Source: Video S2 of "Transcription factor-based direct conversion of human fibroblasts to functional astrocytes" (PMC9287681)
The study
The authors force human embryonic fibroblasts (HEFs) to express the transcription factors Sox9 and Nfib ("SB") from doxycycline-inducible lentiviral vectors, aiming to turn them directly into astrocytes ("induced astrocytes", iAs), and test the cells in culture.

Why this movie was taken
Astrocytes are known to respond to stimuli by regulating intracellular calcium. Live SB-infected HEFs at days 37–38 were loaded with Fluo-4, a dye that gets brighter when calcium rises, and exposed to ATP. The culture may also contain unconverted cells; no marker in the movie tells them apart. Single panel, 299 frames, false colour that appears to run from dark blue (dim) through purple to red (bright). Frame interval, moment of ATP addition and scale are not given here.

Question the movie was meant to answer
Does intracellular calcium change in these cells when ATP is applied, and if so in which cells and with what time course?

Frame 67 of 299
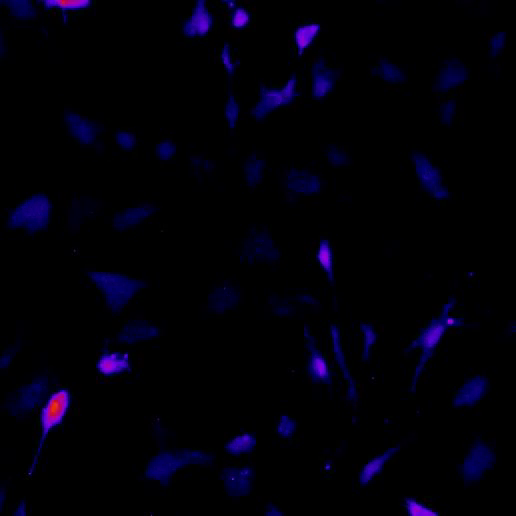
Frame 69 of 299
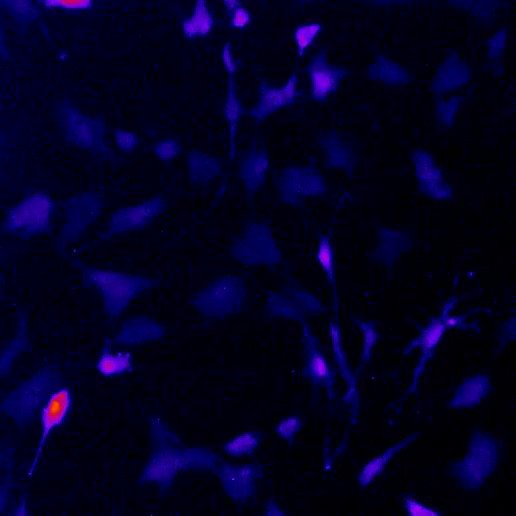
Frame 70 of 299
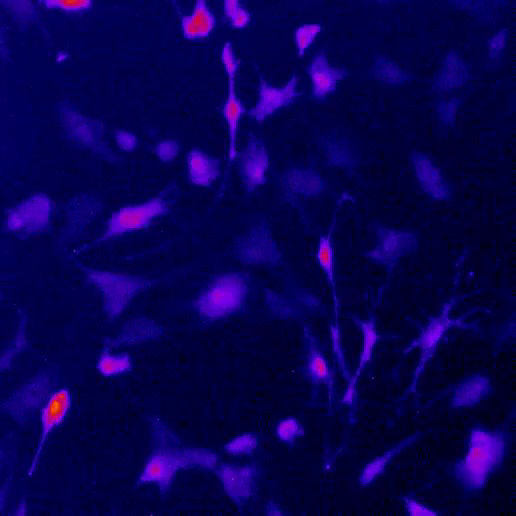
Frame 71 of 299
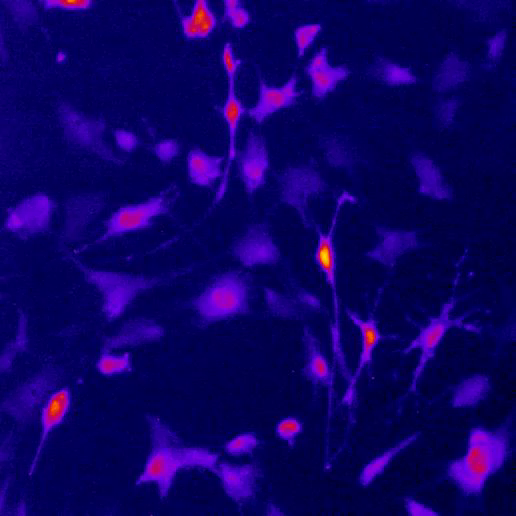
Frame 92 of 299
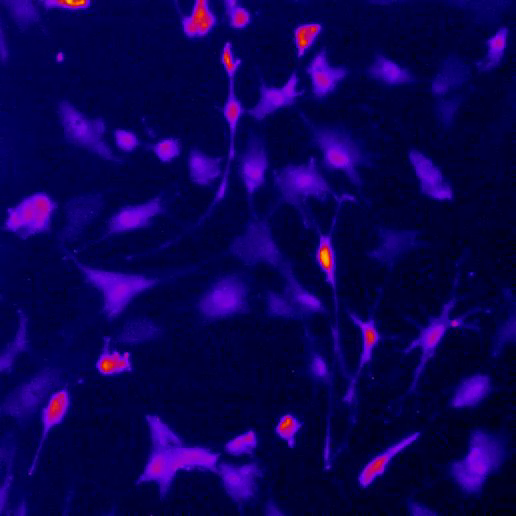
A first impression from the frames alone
A thin process oscillates slowly while the adjoining cell bodies do not, and ATP may reset its rhythm. Frames and notes: the structure rises before the shared response (from about frame 54), joins it near 70-71, then peaks again near 131, 185, 227 and 280. The later spacing is 42-54 frames, and the first interval after the shared response is about 60. Several rises start beside the slender cell's foot and run along the length. The spindle body declines smoothly throughout and the slender cell body stays high. Established knowledge: astrocyte processes can show calcium events independent of the soma. Inference: this is either a compartmentalised process oscillator, possibly belonging to the slender cell, or a separate thin cell. The pre-ATP event argues that ATP did not create the activity, and ATP may instead have reset its phase. Only one pre-ATP event is seen, so a reset is speculative.

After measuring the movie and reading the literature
One thin strand pulses about every 50 seconds
In a culture of converted fibroblasts, one thin strand about 155 micrometres long made a calcium wave roughly every 50 seconds after ATP, while the two brighter cells it crosses did not pulse with it; no marker shows which cell owns it, and such repeated calcium pulses are already well known.

One thin strand in this culture keeps pulsing with calcium after ATP while the two bright cells it crosses do not. Three things could not be tested: who owns the strand, what drives it, and whether ATP reset a clock. What follows is one strand with six rises in one movie.

I recovered intensities from the false colour and made a kymograph. The strand rises at 47-48 before ATP, joins the shared response at 69-70, and then peaks near 131, 184, 227 and 281. At 1 Hz that is about every 50 s; onset intervals are 55, 50, 48 and 51. The rhythm is less secure than it looks. With a long refractory period such regularity has p = 0.07, peak times alone give CV 0.13, and one region among fetal astrocytes is at least as regular.

The neighbours act as controls. None of six neighbouring cell regions, nor the background, follows the strand, whereas its own segments do. The map of peaks minus troughs draws a continuous line past the slender cell's foot, leaving the foot and both cells' processes out. Its upper end tapers beside the spindle process rather than joining it. So the observation stands, but neither proposed soma is supported as the owner. I looked for a soma on the strand and found none: it is 5-9 pixels wide throughout. A separate thin cell and a process of an unseen cell both remain possible.

The rises travel. Leaving out the ATP response, three of five clearly move from the foot end to the top, one is borderline, and the last runs the other way. The foot rose slightly before the first wave, but it lies a few pixels away and did not pulse with later waves, so triggering by contact is unlikely.

An undisturbed 50-frame clock would be 18-24 frames from what was seen. That fits ATP resetting a clock and equally fits ATP starting a new train. Clipping before frame 68 may also hide earlier small events.

The paper plots the share of oscillating responders, not significantly above control fibroblasts, and its methods allow for baseline oscillations; I found no mention of this strand. Human NT2 astrocytes oscillate regularly and ATP evokes it; human mesenchymal cells oscillate over a 26-514 s range. This is a new case of a known behaviour, and the rhythm says nothing about astrocyte identity. What is left as new is one strand whose waves leave its crossed neighbours untouched.

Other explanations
1) Process of the slender cell: about 12%. For: it meets the foot, and waves 1-2 start beside it; the foot rose slightly (10 to 14, frames 42-46) before the strand at 47, though it is only pixels away, so blur is possible. Against: neck, foot and body correlate -0.15 to -0.22 with the strand. 2) Process of the spindle cell: about 8%. For: lies against its lower process at the upper end. Against: spindle process 0.06, body -0.33. 3) Focus, background, compression: under 3%. Against: background -0.09, 0 of 6 neighbouring cell regions follow, moving front. 4) Contact with the foot triggers the waves (overlaps the ownership choices): about 5%. Against: only 3 of 5 clearly foot-first, the last reversed, and the foot does not pulse later. 5) ATP reset a pre-existing clock versus started a new train: undecidable with 1 earlier event. 6) Irregular pulses with a long refractory period rather than a clock: open, p = 0.07 at 40 frames.

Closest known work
Nearest opened: PMC3342170 (passages), human NT2-derived astrocytes with regular pacemaker calcium oscillations (mean 93 s) and ATP leading to regular oscillations; propagation along neuronal processes is also described. Left as new: only that here one thin strand pulses while the cells it crosses do not, with a wave direction that reverses at the last event; one example. PMC4999807 (opened in passages): human adipose mesenchymal cells oscillate (mean 82 s, range 26-514 s), and one electric pulse makes all exposed cells peak together; so this period is no sign of astrocyte identity. PMC10754692 (opened in passages): model and HEK data for inter-spike intervals after stimulus onset. PMC9287681 (source, opened): counts oscillating responders, no process analysis. PMC8216559, PMC8533159 (not opened): reviews of calcium events in astrocyte processes, a lead only. PMC9228989 (not opened): fibroblast-to-astrocyte conversion with calcium signalling.

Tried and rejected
Shared background or focus: rejected. Slender foot or arm taking part: not seen. Strand unusually regular: not upheld, a fetal-astrocyte region has lower CV (0.11 against 0.13, though from 2 intervals against 3). Soma on the strand: looked for by width, not found. Always starting at the foot: rejected (3 of 5 clear). First event at 54: corrected to 47-48. Several cells peaking near 131: onsets spread over frames 100-160, not pursued. An early seed trace gave an empty mask and was discarded.

